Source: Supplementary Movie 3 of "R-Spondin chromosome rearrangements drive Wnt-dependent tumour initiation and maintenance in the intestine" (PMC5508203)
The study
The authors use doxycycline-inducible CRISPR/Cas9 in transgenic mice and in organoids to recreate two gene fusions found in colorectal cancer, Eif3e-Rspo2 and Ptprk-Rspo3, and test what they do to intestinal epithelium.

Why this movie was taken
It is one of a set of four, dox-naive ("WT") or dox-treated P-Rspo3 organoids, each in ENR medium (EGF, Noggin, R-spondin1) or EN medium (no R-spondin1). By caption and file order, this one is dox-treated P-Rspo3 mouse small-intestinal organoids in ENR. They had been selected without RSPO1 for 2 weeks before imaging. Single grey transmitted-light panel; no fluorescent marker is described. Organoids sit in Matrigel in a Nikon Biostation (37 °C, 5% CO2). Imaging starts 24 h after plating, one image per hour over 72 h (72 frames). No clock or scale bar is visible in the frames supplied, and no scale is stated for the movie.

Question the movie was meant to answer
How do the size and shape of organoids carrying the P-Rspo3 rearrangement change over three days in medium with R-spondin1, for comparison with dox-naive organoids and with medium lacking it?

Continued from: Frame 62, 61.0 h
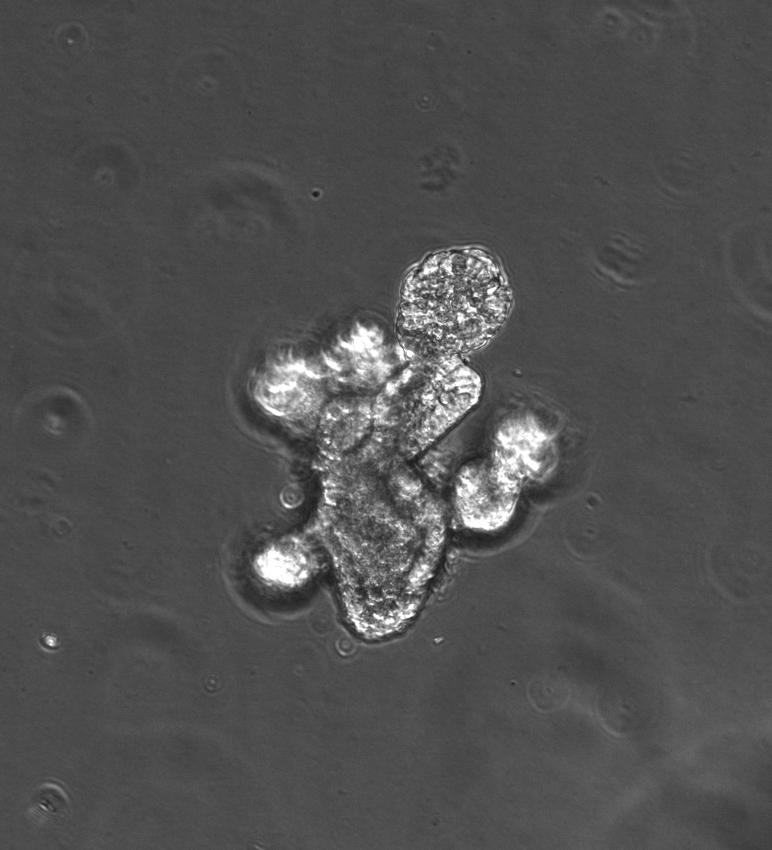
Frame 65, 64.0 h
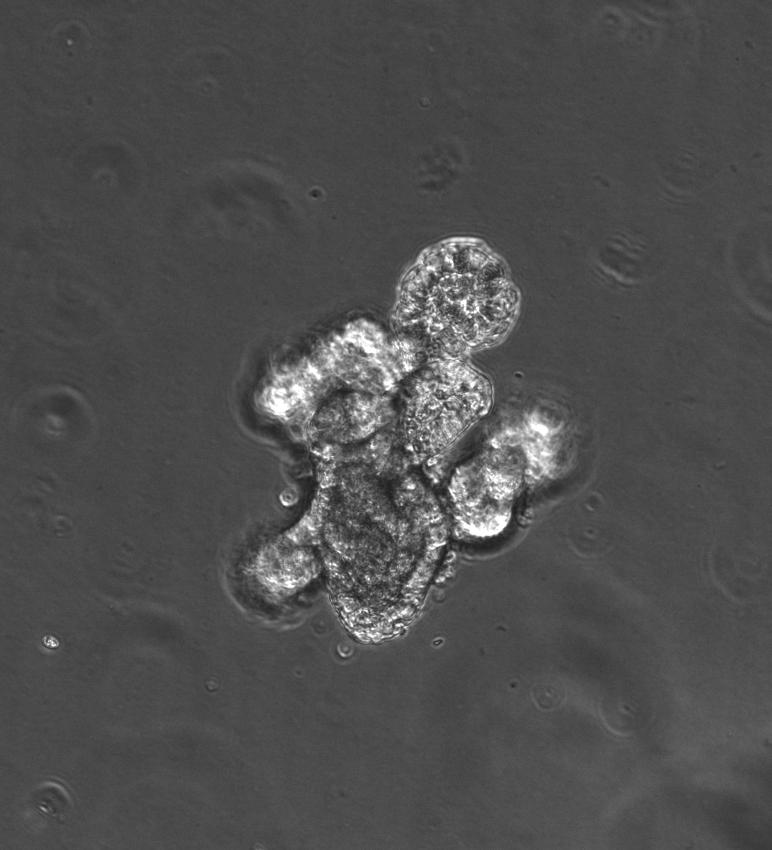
The deep bud keeps its crypt-like epithelium, but the cells now ring a broad space instead of meeting at a point. From 62 h a band of wedge-shaped to columnar cells surrounds a round granular centre nearly half as wide as the tip, whereas at 34 and 38 h they converged on a tiny centre. The centre is probably lumen with its contents and the surrounding apical surfaces. The lumen may have opened, but the change came in one hour as the focal plane shifted, so part of it, and of the tip's apparent widening by about a tenth, may be a different section through the same bud. Individual cells now bulge along its scalloped edge.

The stalk below lost its crosswise striping and became rounder and speckled, consistent with seeing the columnar sheet more end-on, perhaps as its tension eased. The youngest bud widened again at its base, so its compact knob at 61 h was not lasting.

The clefts in both two-lobed branches look shallower, most clearly beside the deep bud's stalk, where the lobes now form a nearly continuous arch. Their separation was therefore less secure than I suggested, though tilt or blur could hide it. Nearby, an oval lobe became more distinct, possibly a fold or bud turning into view. Several small bodies cluster along the central body's flank, so shedding continues there, but the sheet itself looks unbroken.

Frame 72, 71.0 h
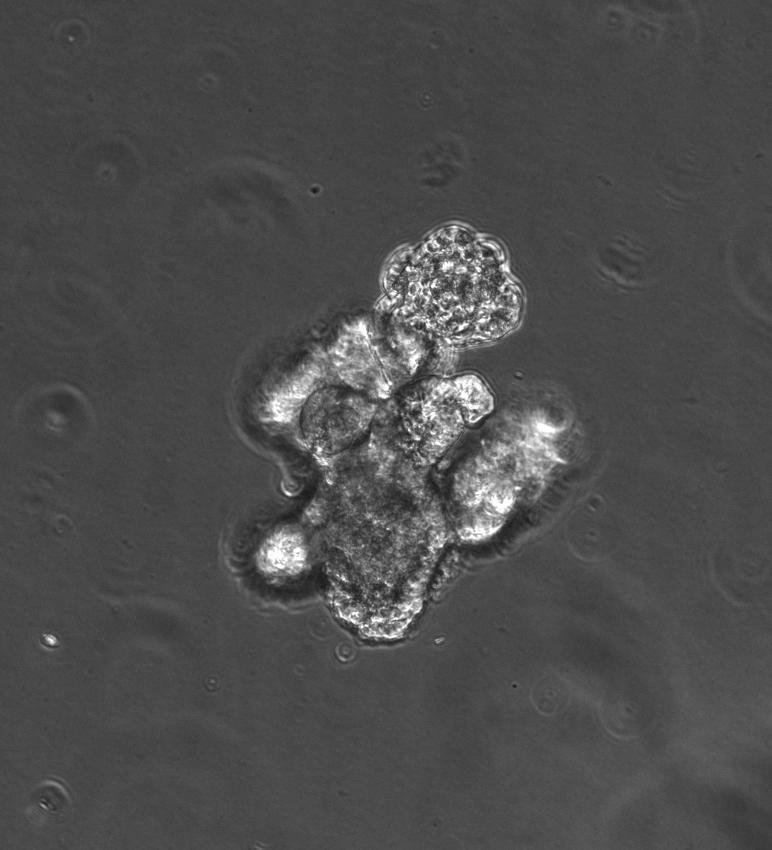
The epithelium ends the movie still budding, with its deep crypt-like bud breaking into lobes. Through 66 h wedge-shaped cells ringed a broad central area; by 68 h the interior was granular and the edge scalloped, and by 70 to 71 h indentations divided it into several bulges as the tip widened by about a tenth. Focus or tilt could hide the radial packing, but not easily carve the outline. Uneven contraction or early secondary budding could explain it, as could cells rounding as the sheet loosens. Proliferation may add cells, but is not resolved.

The stalk below pushed out a corner that became a notched knob by 71 h. The youngest bud compacted again between 66 and 68 h and stayed compact, now clearly smaller in outline than at its fullest around 35 h, by tilt, contraction or cell loss. The oval lobe keeps a smooth, sharper border, favouring a real bud or fold, and a straight seam now crosses the adjacent arch, probably two walls pressed together. Small bodies still line the central body's flank, and its granular interior has darkened further, which would fit continued shedding both outward and into the lumen.

With both R-spondin sources available, growth has stayed branched rather than cystic; the fusion's contribution cannot be read from this organoid alone.

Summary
This organoid is a closed intestinal epithelium whose crypt-like buds surround a lumen-containing body. In such cultures, Wnt sustains bud stem cells, R-spondin amplifies it, and differentiated cells are shed into the lumen. Here RSPO1 was supplied, and the rearranged epithelium should also make Rspo3, though neither the fusion nor Wnt activity is visible.

By 7 h a smooth flank had budded, and by 21 h it was a long finger, while the forked branch's tips separated. Later growth was slower and dominated by reshaping. Notches and necks formed and relaxed within hours, so contractility, folding or lumen pressure probably contributed, with proliferation supplying cells. In mouse crypts, cells can rearrange within about two hours without dividing (PMC6054609). Wedge-shaped cells ringed the deep bud's centre from 34 h, with interruptions, to 66 h; the centre was tiny at first and broad from 62 h. The long bud was cleft from about 50 h, less clearly so after 61 h. By 71 h the deep bud was lobed and wider, the youngest bud compact, the central body darker and its flank lined with small shed bodies, without widespread breakdown. Sudden changes at 34 to 37 h and at 62 h were largely focus shifts.

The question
In medium with R-spondin1, the organoid's longest span grew from roughly 280 to 445 pixels, about 1.6-fold, and its projected area roughly doubled, up to 2.3-fold with optical halo included. Area rose fastest before 21 h, by about two thirds. The deep bud accounts for much of the later extension; its tip widened from about 100 to 137 pixels between 38 and 71 h. Its shape stayed branched and it never turned into a smooth cyst (0, 21, 54 and 71 h).

The companion movies put this in context. A dox-naive organoid with R-spondin1 also budded and grew about 2.4-fold in area, so the rearrangement gave no obvious growth advantage here. A P-Rspo3 organoid without R-spondin1 also budded and grew by a similar factor. A dox-naive organoid without R-spondin1 never budded: its smooth sphere lost its radial packing and came apart into rounded cells at about 14 to 18 h. The visible difference is therefore survival and budding when R-spondin1 is withdrawn, as expected if the epithelium supplies its own.

Only one organoid per condition was measured, starting sizes differ (the dox-naive organoid without R-spondin1 was about a third the area), there is no physical scale, and tilt and focus make late outlines approximate.

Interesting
1. The long bud was notched and relaxed (waist at 7 h, notch at 46 h, eased at 47 h) before a longer-lasting cleft from about 50 h, at a tip-shoulder division already visible at 34 h. Crypt partition may begin as reversible contraction at a weak spot. In other work, fission starts where Lgr5+ cells cluster between Paneth-rich regions (PMC4922642). Confidence is moderate for the folding and low for true fission. Three-dimensional imaging with myosin and Lgr5 reporters, plus brief myosin inhibition, would test it.

2. The deep bud lost visible radial packing and became lobed between 66 and 71 h. This could be early secondary budding or cells rounding as the sheet loosens. A granular interior and scalloped, widening edge also appeared as the dox-naive organoid without R-spondin1 broke down, so loosening is a serious alternative, although no cells dispersed here. The outline change is fairly certain, its cause is not. Longer imaging, with E-cadherin, lysozyme and cleaved caspase-3 staining at the end, would separate them.

3. Buds sharing one body diverged: the deep bud kept enlarging, while the youngest grew until about 35 h and ended smaller than it was at 21 h. Stem or Paneth cell numbers, or mosaic Rspo3 expression, may differ. Confidence is low, because tilt and focus shorten buds. Bud-by-bud EdU labelling, Rspo3 in situ hybridisation and Lgr5 imaging would test it.

